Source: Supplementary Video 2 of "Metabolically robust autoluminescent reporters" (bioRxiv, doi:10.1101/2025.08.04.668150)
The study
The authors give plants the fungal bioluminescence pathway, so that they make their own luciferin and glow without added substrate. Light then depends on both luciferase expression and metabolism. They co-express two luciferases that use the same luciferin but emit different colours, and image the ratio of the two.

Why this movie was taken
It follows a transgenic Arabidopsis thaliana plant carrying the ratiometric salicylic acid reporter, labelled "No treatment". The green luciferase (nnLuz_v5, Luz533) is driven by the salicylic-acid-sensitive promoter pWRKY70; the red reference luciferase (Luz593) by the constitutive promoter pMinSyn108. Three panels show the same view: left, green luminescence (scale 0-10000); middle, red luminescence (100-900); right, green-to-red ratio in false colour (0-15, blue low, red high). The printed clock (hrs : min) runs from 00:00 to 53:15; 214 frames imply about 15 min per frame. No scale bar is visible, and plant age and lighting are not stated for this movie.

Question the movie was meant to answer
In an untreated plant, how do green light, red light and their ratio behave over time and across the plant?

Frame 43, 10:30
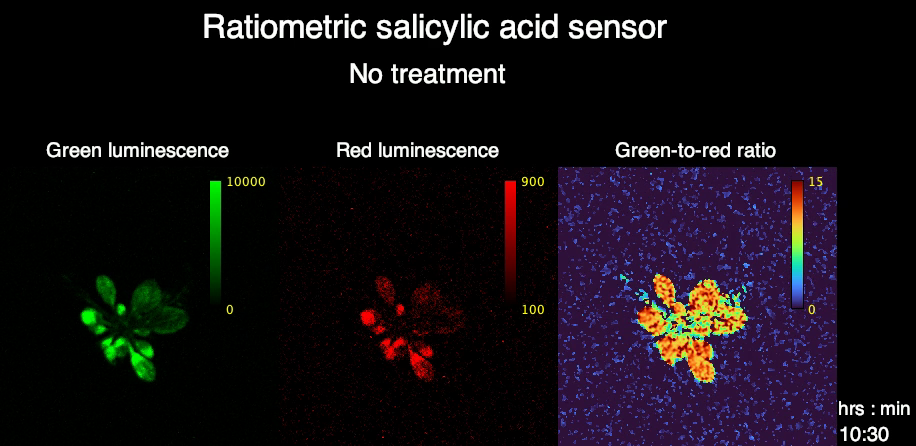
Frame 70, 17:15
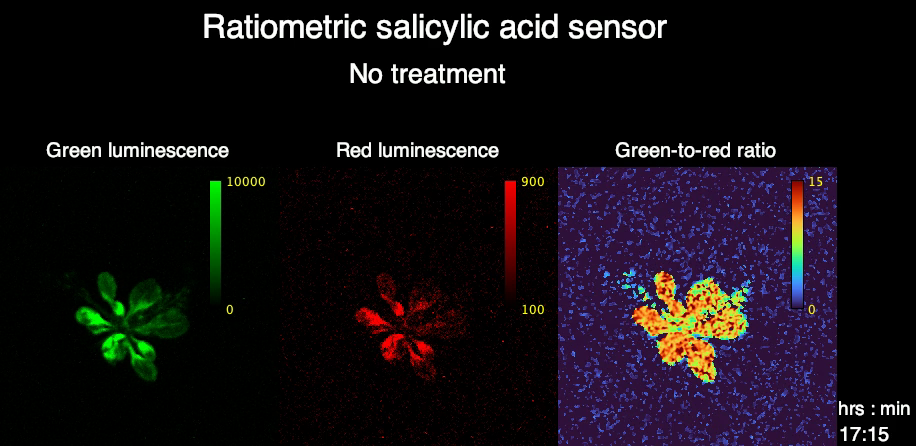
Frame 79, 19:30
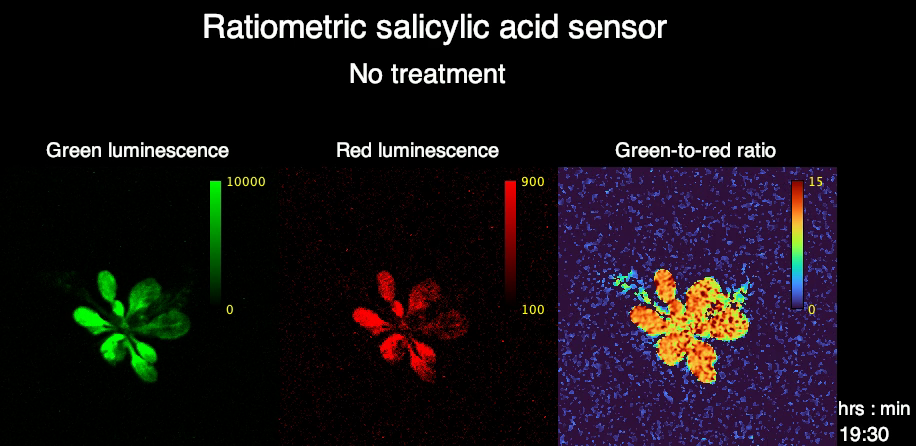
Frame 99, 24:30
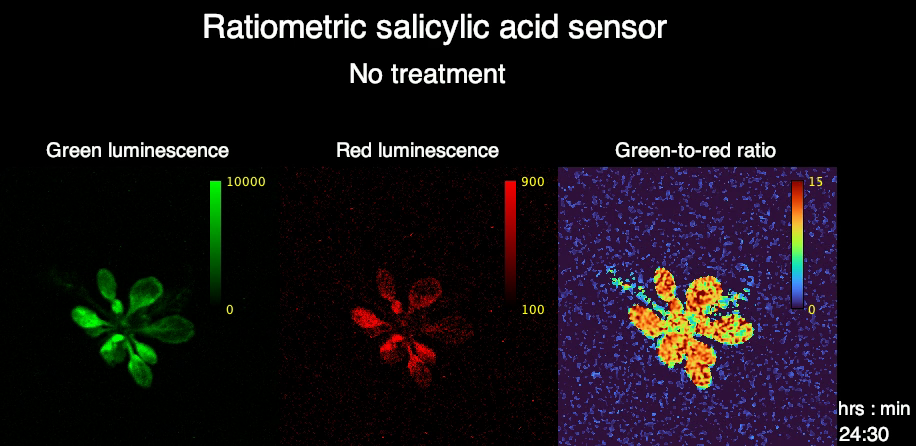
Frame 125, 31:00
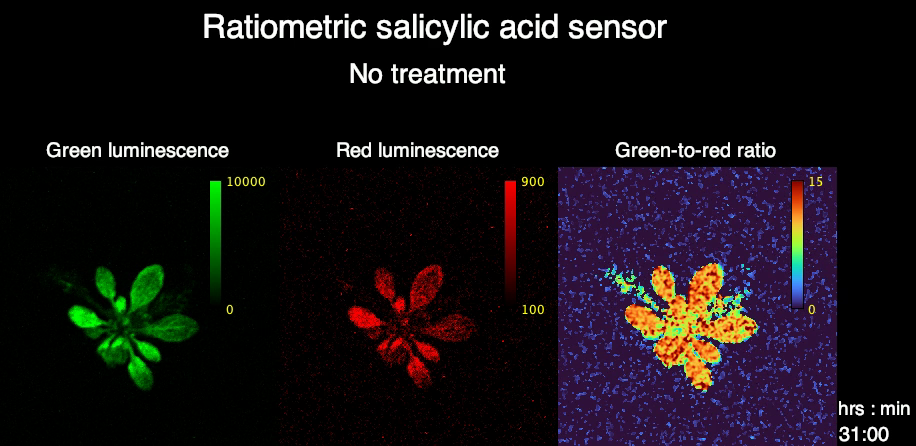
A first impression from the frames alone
Four abrupt light steps fit one repeating cycle of about 9 h and 15 h. Seen: sudden changes within one or two 15-minute frames at about 07:15, 16:00-16:30, 31:00 and 40:00. The intervals are roughly 9, 15 and 9 h, and the like pairs (07:15 and 31:00; 16:00 and 40:00) are each about 24 h apart. Both luciferases change together and the ratio stays near 11. Inference: one two-edged external schedule, such as a short-day light cycle or a temperature or chamber cycle, could produce all four steps, with the slow swings as the plant's response. The fungal pathway needs caffeic acid, malonyl-CoA, NADPH and oxygen, so a light or temperature edge could act within minutes. A clock alone would more readily give smooth changes. Lighting is not stated and each edge has only one repeat.

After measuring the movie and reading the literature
Blank background reveals a hidden daily chamber schedule
In this time-lapse of a self-glowing plant, the plant-free background switches between two levels four times on a cycle of about 9 and 15 hours, and the plant's two clear brightness jumps fall at or within half an hour of two of those switches, so an unstated daily schedule, perhaps lights going off and on, is the likely but untested cause.

The cause is untested: no light, temperature or door record exists in these files, and no run under constant or shifted conditions. What follows concerns one plant in one 53-hour movie, with partial support from a second.

The reader proposed that four abrupt light changes follow one external schedule of about 9 and 15 hours. In the plant, 2 of 4 steps hold up. At 31:00 and 40:00 both colours rise within one 15-minute frame in 7 of 7 regions of the rosette, 18 and 21 robust deviations in whole-rosette green. At 16:15 four regions dim and three brighten, perhaps with leaf movement. At 07:15 the change is under 5% in green and would not be chosen blind. Twelve of the 16 largest green deviations fall in the first 6.25 hours, where no scheduled edge exists; the remaining four lie within two frames of an edge.

Those edges come from plant-free pixels. Red background switches between two levels at 07:45, 16:15, 31:30 and 40:00 in the pooled fit, and within half an hour of those times in 4 of 4 regions. Green and ratio panels agree within half an hour. It repeats best at 23.75 h and is uncorrelated with plant brightness, so plant glare does not explain it. Opposite movement of plant and background at 31:00 argues against a gain change. Something outside the plant therefore followed a two-edged daily schedule. That it caused the two clear plant steps is a strong inference, about 80%. Against it, the plant jump at 31:00 comes two frames before the fitted background edge, and the same kind of edge at 07:15 produced almost nothing.

What the schedule was is open. Background rises at once and falls over 30-60 minutes, as afterglow or lamp heat would, so I favour a long day with 31:00 as lights-off and 40:00 as lights-on (about 60%). A 9-hour day or a temperature cycle is not excluded.

Video 1 shows a fast daily rise on 2 of 3 days in a plant with only the red luciferase, and a gradual one on the third, with off-schedule changes nearly as large. Videos 3 and 4 are too short.

Figure 3C already plots the 31 h spike and 40 h rise as a mean of five samples under 'Metabolic fluctuations', starting at 10 h. The passages read state no light cycle. Light-correlated luminescence in fungal-pathway plants is published (PMC10363767). This is a new case of a known effect. Its use is practical: part of the fluctuation used to show ratio robustness is probably imposed by the chamber, and the blank background can reveal it.

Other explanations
(1) Temperature or ventilation cycle without lamps, about 20%. For: the paper lists temperature and oxygen as influences, and a warmer camera broadens noise, as seen (tail ratio 1.14 at threshold 2, 1.75 at 40). Against: rise within one frame. Not excluded.
(2) Camera gain or exposure, about 3%: at 31:00 the plant rises while background falls; at 16:15 the whole rosette falls while background rises.
(3) Ambient light added to plant pixels, under 5%: background shift is below one display unit, plant step about 15 at 40:00.
(4) Plant light scattered into background, excluded as main cause here: correlation about 0; background high at 0-7 h when the plant is dimmest.
(5) Clock alone for the sharp steps, about 5%: a plant clock cannot switch plant-free pixels. It may shape the slow swings; untested.
(6) Leaf movement: may explain much of the 16:15 event (mask area about 5200 to 4450 pixels by 17:15), not the 7-of-7 rises.
(7) Short-day lights (9 h day), the reader's example, about 15%: needs background lower with lights on. Not excluded.
(8) Early changes as settling after setup: likely for 00:15-06:15, untested.

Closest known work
Nearest: PMC10363767 (opened by keyword). Fungal-pathway tobacco seedlings in 12 h light/12 h dark; luminescence correlates positively with light (Figure 4h, read as caption and text), and darkness or DCMU lowers caffeic acid and hispidin. Same: external light drives total luminescence through metabolism. What is left as new: two-colour data at 15 min, with abrupt edges read against a background timer, and a possible spike before dimming; no such spike in the passages read.
PMC7164954 (opened): fungal pathway in Petunia flowers; 35S control had no day-night peak. Opposite outcome, in detached transient tissue.
PMC12235419 (opened): circadian bioluminescence from constitutively driven luciferase in duckweed with added luciferin, in constant light.
PMC13376918 (opened): single-colour hormone reporters with the same pWRKY70 and pORCA3 promoters; notes signal depends on metabolism; no match for photoperiod or circadian.
PMC10927554 (opened): brighter pathway; no match for circadian or diurnal.

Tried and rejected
Camera gain, scattered plant light, duplicate frames and additive ambient light, each rejected on the measurements above. The claim that all four plant steps are abrupt and alike was rejected (2 of 4). First background script failed on a mask size and a Video 1 script ran out of memory; rerun as checks. Video 1 background rises with plant brightness, so it cannot serve as a second timer. True counts and ratio cannot be recovered from the offset display. The earlier preprint and PMC7610436 could not be opened.

